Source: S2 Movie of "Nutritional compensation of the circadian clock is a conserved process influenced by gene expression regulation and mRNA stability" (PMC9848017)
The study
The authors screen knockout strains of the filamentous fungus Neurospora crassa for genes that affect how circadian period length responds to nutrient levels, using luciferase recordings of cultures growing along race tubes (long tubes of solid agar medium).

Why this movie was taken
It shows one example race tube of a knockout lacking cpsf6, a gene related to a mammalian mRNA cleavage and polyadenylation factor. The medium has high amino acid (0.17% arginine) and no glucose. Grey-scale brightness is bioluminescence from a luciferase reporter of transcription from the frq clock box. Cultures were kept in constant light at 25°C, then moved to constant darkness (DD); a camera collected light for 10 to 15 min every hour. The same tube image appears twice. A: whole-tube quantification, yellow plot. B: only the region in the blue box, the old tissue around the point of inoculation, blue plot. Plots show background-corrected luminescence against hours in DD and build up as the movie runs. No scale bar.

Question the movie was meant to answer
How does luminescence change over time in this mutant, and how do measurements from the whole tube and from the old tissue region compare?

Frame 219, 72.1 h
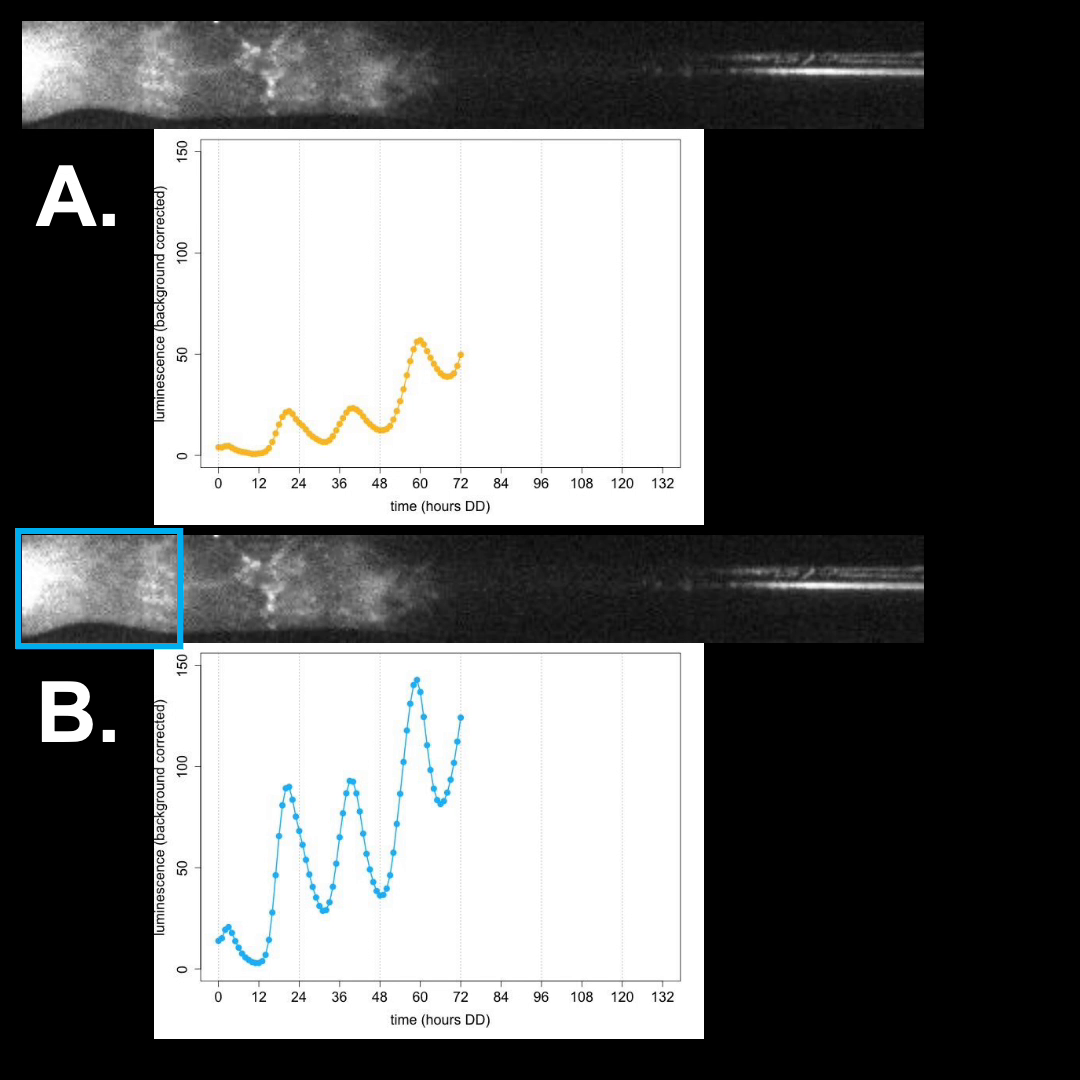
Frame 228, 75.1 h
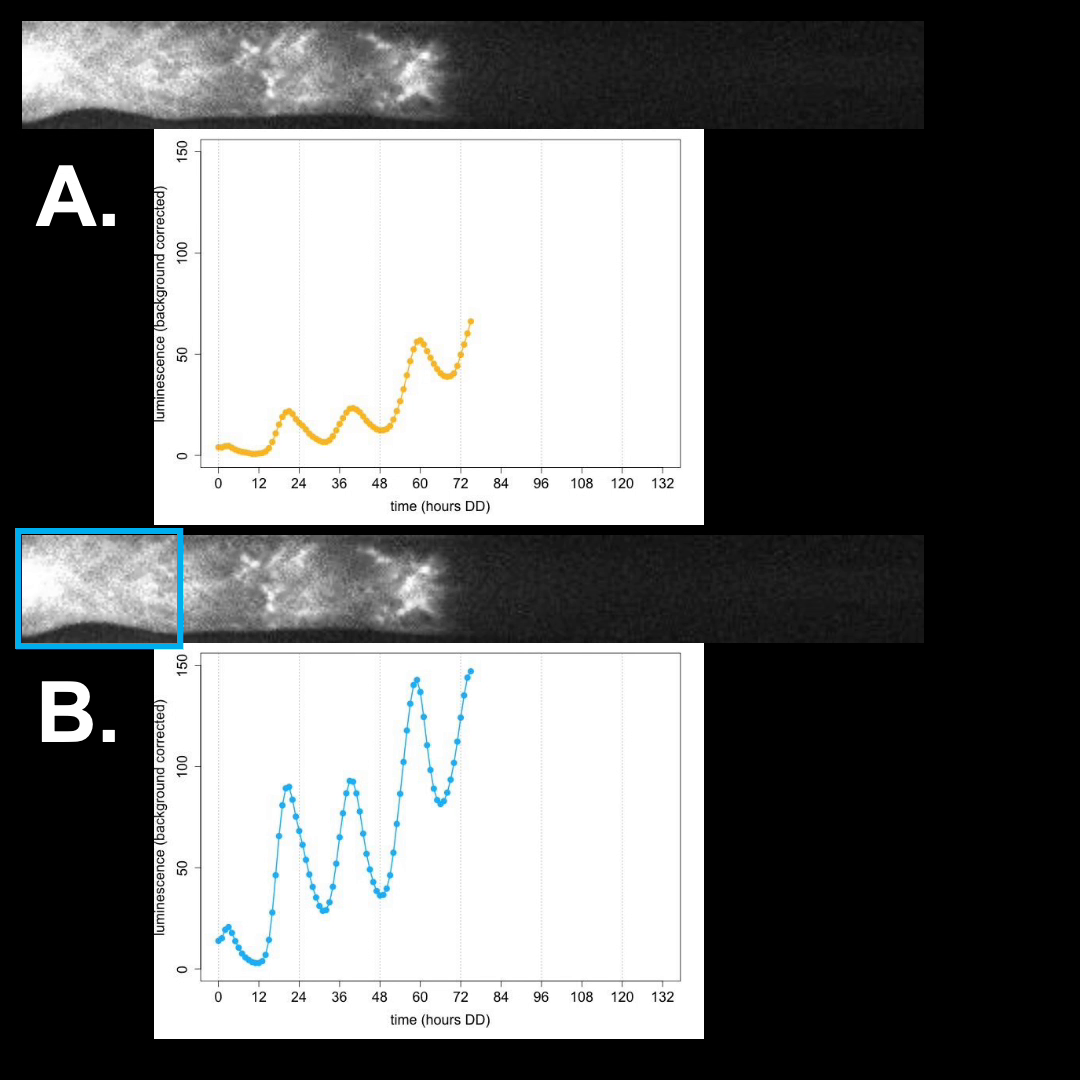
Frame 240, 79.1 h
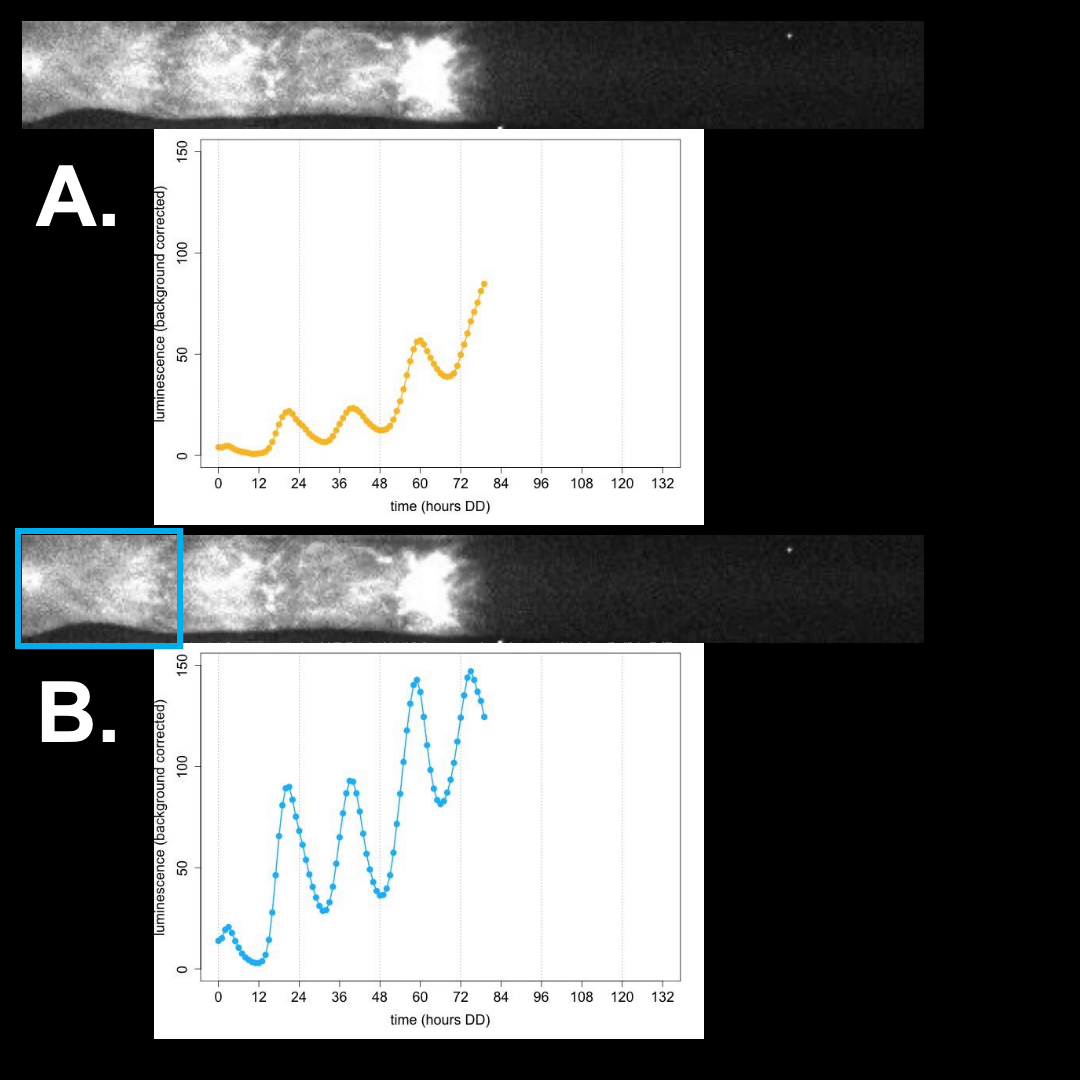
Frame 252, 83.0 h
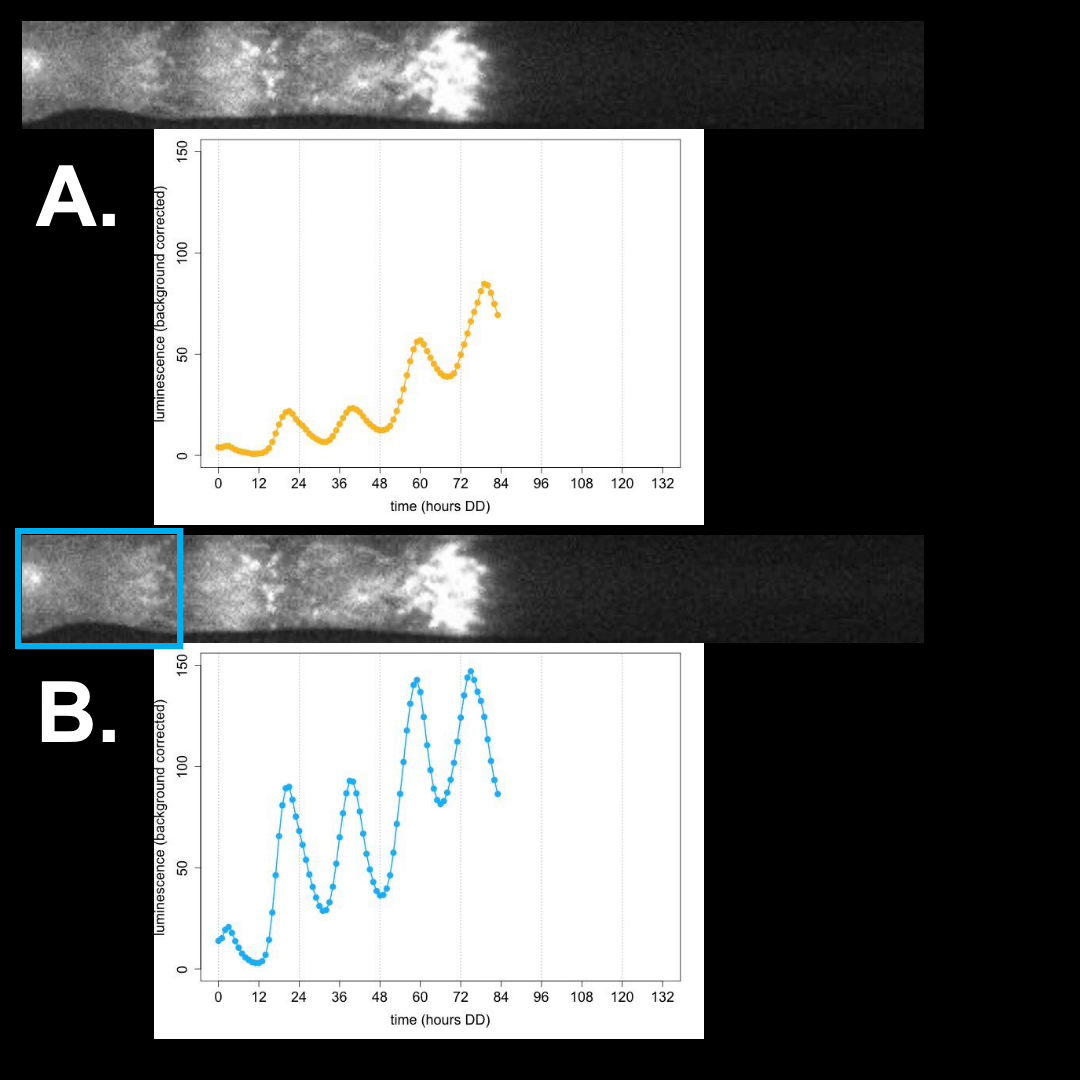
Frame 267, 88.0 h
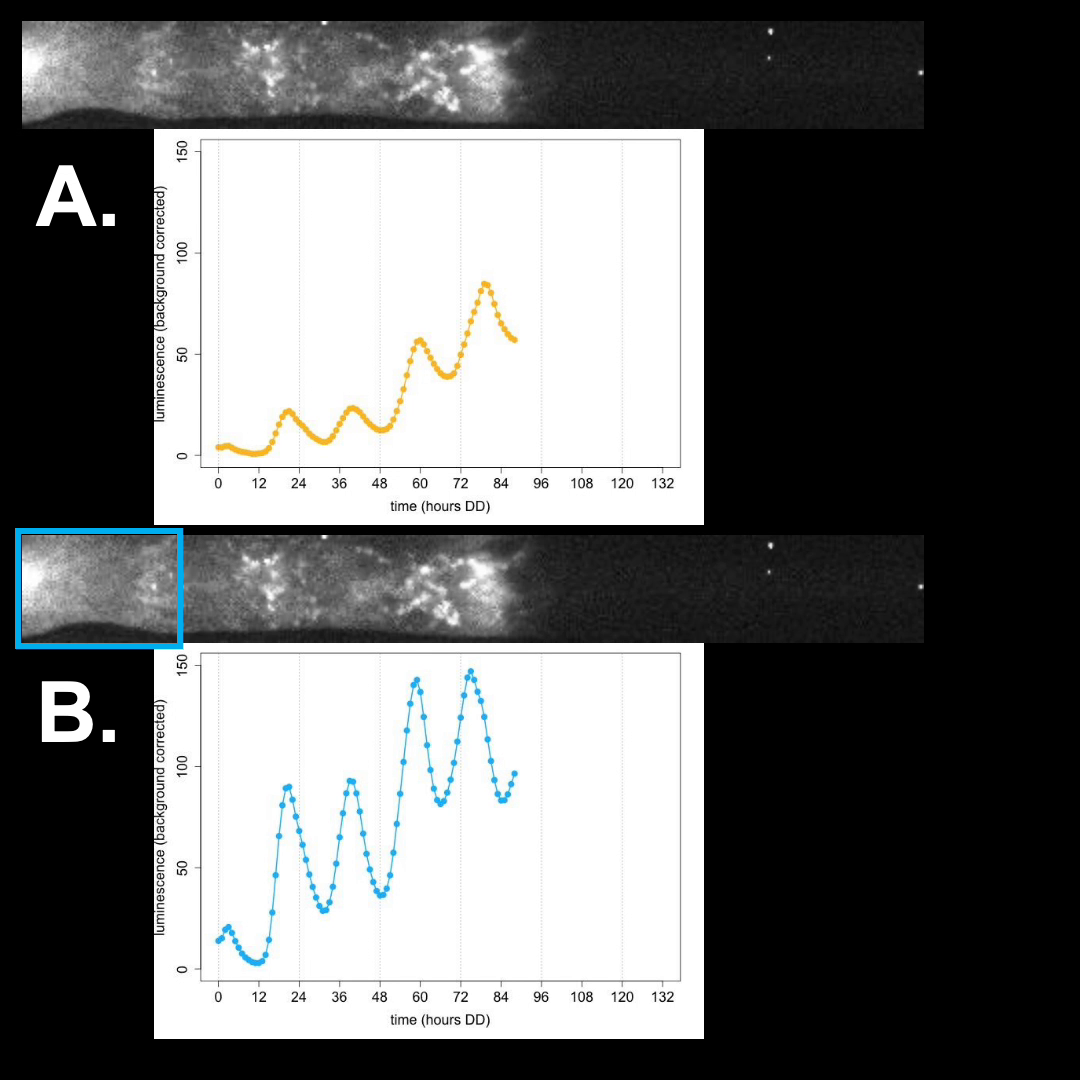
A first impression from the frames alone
Old hyphae gain a full cycle on younger hyphae of the same colony. Seen: the old-tissue plot shows seven peaks (about 20, 39, 59, 75, 90, 107 and 124 h) and the whole-tube plot six (about 21, 40, 60, 79, 100 and 120 h). The first three nearly coincide, then the traces separate and run almost opposite. Fixed patches outside the box repeat about every 19-20 h, so growth alone does not make the difference. Old-tissue troughs stay about 17-18 h apart until the weak last cycle, so a falling baseline alone does not either. Known: Neurospora hyphae fuse and share cytoplasm, and period depends on nutrient state. Inference: local age or nutrient state sets different periods along one connected mycelium, with coupling too weak to synchronise them. Loss of cpsf6 could create or exaggerate this, but no wild type is shown on this medium.

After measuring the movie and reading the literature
Oldest fungus runs a faster daily clock
In this mutant fungus the oldest part of the colony cycles about every 17 hours while much of the younger part cycles every 18 to 20 hours, so the two drift about half a cycle apart; this is the result the authors made the movie to show.

Not testable here: arginine in the medium was not measured, coupling was not disturbed, and there is one mutant tube, so cause and mechanism remain inference.

The movie shows a fungal colony growing along a tube, with a glowing reporter for its circadian clock. The first reader saw seven peaks in old tissue against six in the whole tube, and inferred that parts of one connected mycelium keep different periods.

The regional difference is there. Box peaks fall at 20.5, 39.5, 59, 75, 89.5, 107 and 123.5 h, whole-tube peaks at 21, 40, 60, 79.5, 99.5 and 119.5 h. Growth cannot explain it: at fixed positions over 70-129 h, 13 of 13 columns in the box fit periods below 17.5 h, against 4 of 24 outside. Detrended signals pass from in phase before 60 h to nearly opposite at 85-110 h, correlation about -0.97 against two outside regions. Troughs move with peaks and thirds of the tube agree.

Some measurements go against the strong wording. The old tissue does not gain a full cycle; its lead is about 8-12 h, roughly half a cycle, and over one outer region it falls from 10.4 to 8.9 h at the last peak. Over 85-129 h, 9 of 24 outside columns are also below 17.5 h, so the contrast narrows. The link with tissue age is weak (rho = -0.27). There is no border at the box.

The source paper already reports and plots the result. Both cpsf5 and cpsf6 knockouts shorten after about 60 h in old tissue on high arginine. Fig 4A gives 17.3 against 19.4 h for the cpsf6 knockout and 21.4 against 21.7 h for the control on the same medium, N = 4 tubes each. The wild type that the first reader missed is therefore in the figure and shows no split. The movie legend gives the authors' reading: a fall from high to low amino acids reveals the defect.

One detail was not seen in the parts of the paper I read. In 3 of 3 bands of this tube, tissue laid down when the front was brightest runs ahead of the tissue beyond it. But wild type on zero nutrient shows this in 3 of 3 bands too, and the growth of the lead appears by peaks in 3 of 3 mutant bands and by troughs in only 1 of 3. I claim no mutant effect there.

Verdict: real, ordinary for this paper, and the intended result of the movie. The amino acid and coupling explanations are untested by it.

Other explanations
1) Growth of new bright tissue alone: contributes to the whole-tube trace; rejected as sole cause because fixed patches differ; under 5%.
2) Falling baseline: troughs keep pace and log-detrended fits agree; under 5%.
3) Tissue age or another local change rather than arginine depletion: not excluded, about 30%. Needs fresh arginine given to old tissue, not done.
4) A central pacemaker sending waves with one shared period: poor fit before 100 h, as the lead grows from 2.1 to 10.4 h; but the levelling afterwards is what a shared final period would give, and the outside fits narrow to 15.5-19.3 h. About 10%.
5) Saturation or light scatter: would blur phase, not give antiphase; about 2%.

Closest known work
Nearest: PMC9848017, the source paper (opened; figures 11, 12, 33, 34): same strain, medium and comparison, with replicates and matched control. Left as new: only a position-by-position description in one tube, and the correction that about half a cycle, not a full one, is gained. It also cites an earlier prd-1 paper (ref 37) with a region-specific period defect; I searched and could not find that paper to open.
PMC10335657 (opened passages): CPSF6 loss changes period and temperature compensation in human cells; no spatial aspect.
PMC12525002 (opened passages): nutrient compensation in Neurospora; no old-versus-young comparison in the passages read.
PMC5082370 (opened passages): single Neurospora cells out of phase, synchronising in droplets; bears on coupling only.
Memory lead, unopened: Dharmananda and Feldman 1979, clock phase in ageing Neurospora cultures; searches 17 and 27 did not return it.

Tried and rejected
Band lead growing each cycle as a mutant effect: tested against wild type and dropped. Clean dependence of period on tissue age: weak correlations, non-independent intervals. Wild-type and set-2 movies as matched controls: wrong medium or genotype, and the wild-type high-glucose panel saturates on display. Outer positions (x > 380) left out of the column counts, since too few cycles remain. Automatic pairing gave a few mismatches (one trough lead of -3.7 h; inoculum peak leads of -5.0 and -4.9 h and front-passage values of 9.5-9.6 h); these come from pairing to the wrong cycle or to the passing front and were not used as leads. Searches 17, 18, 23-27, 29, 30 found nothing closer than the source paper.

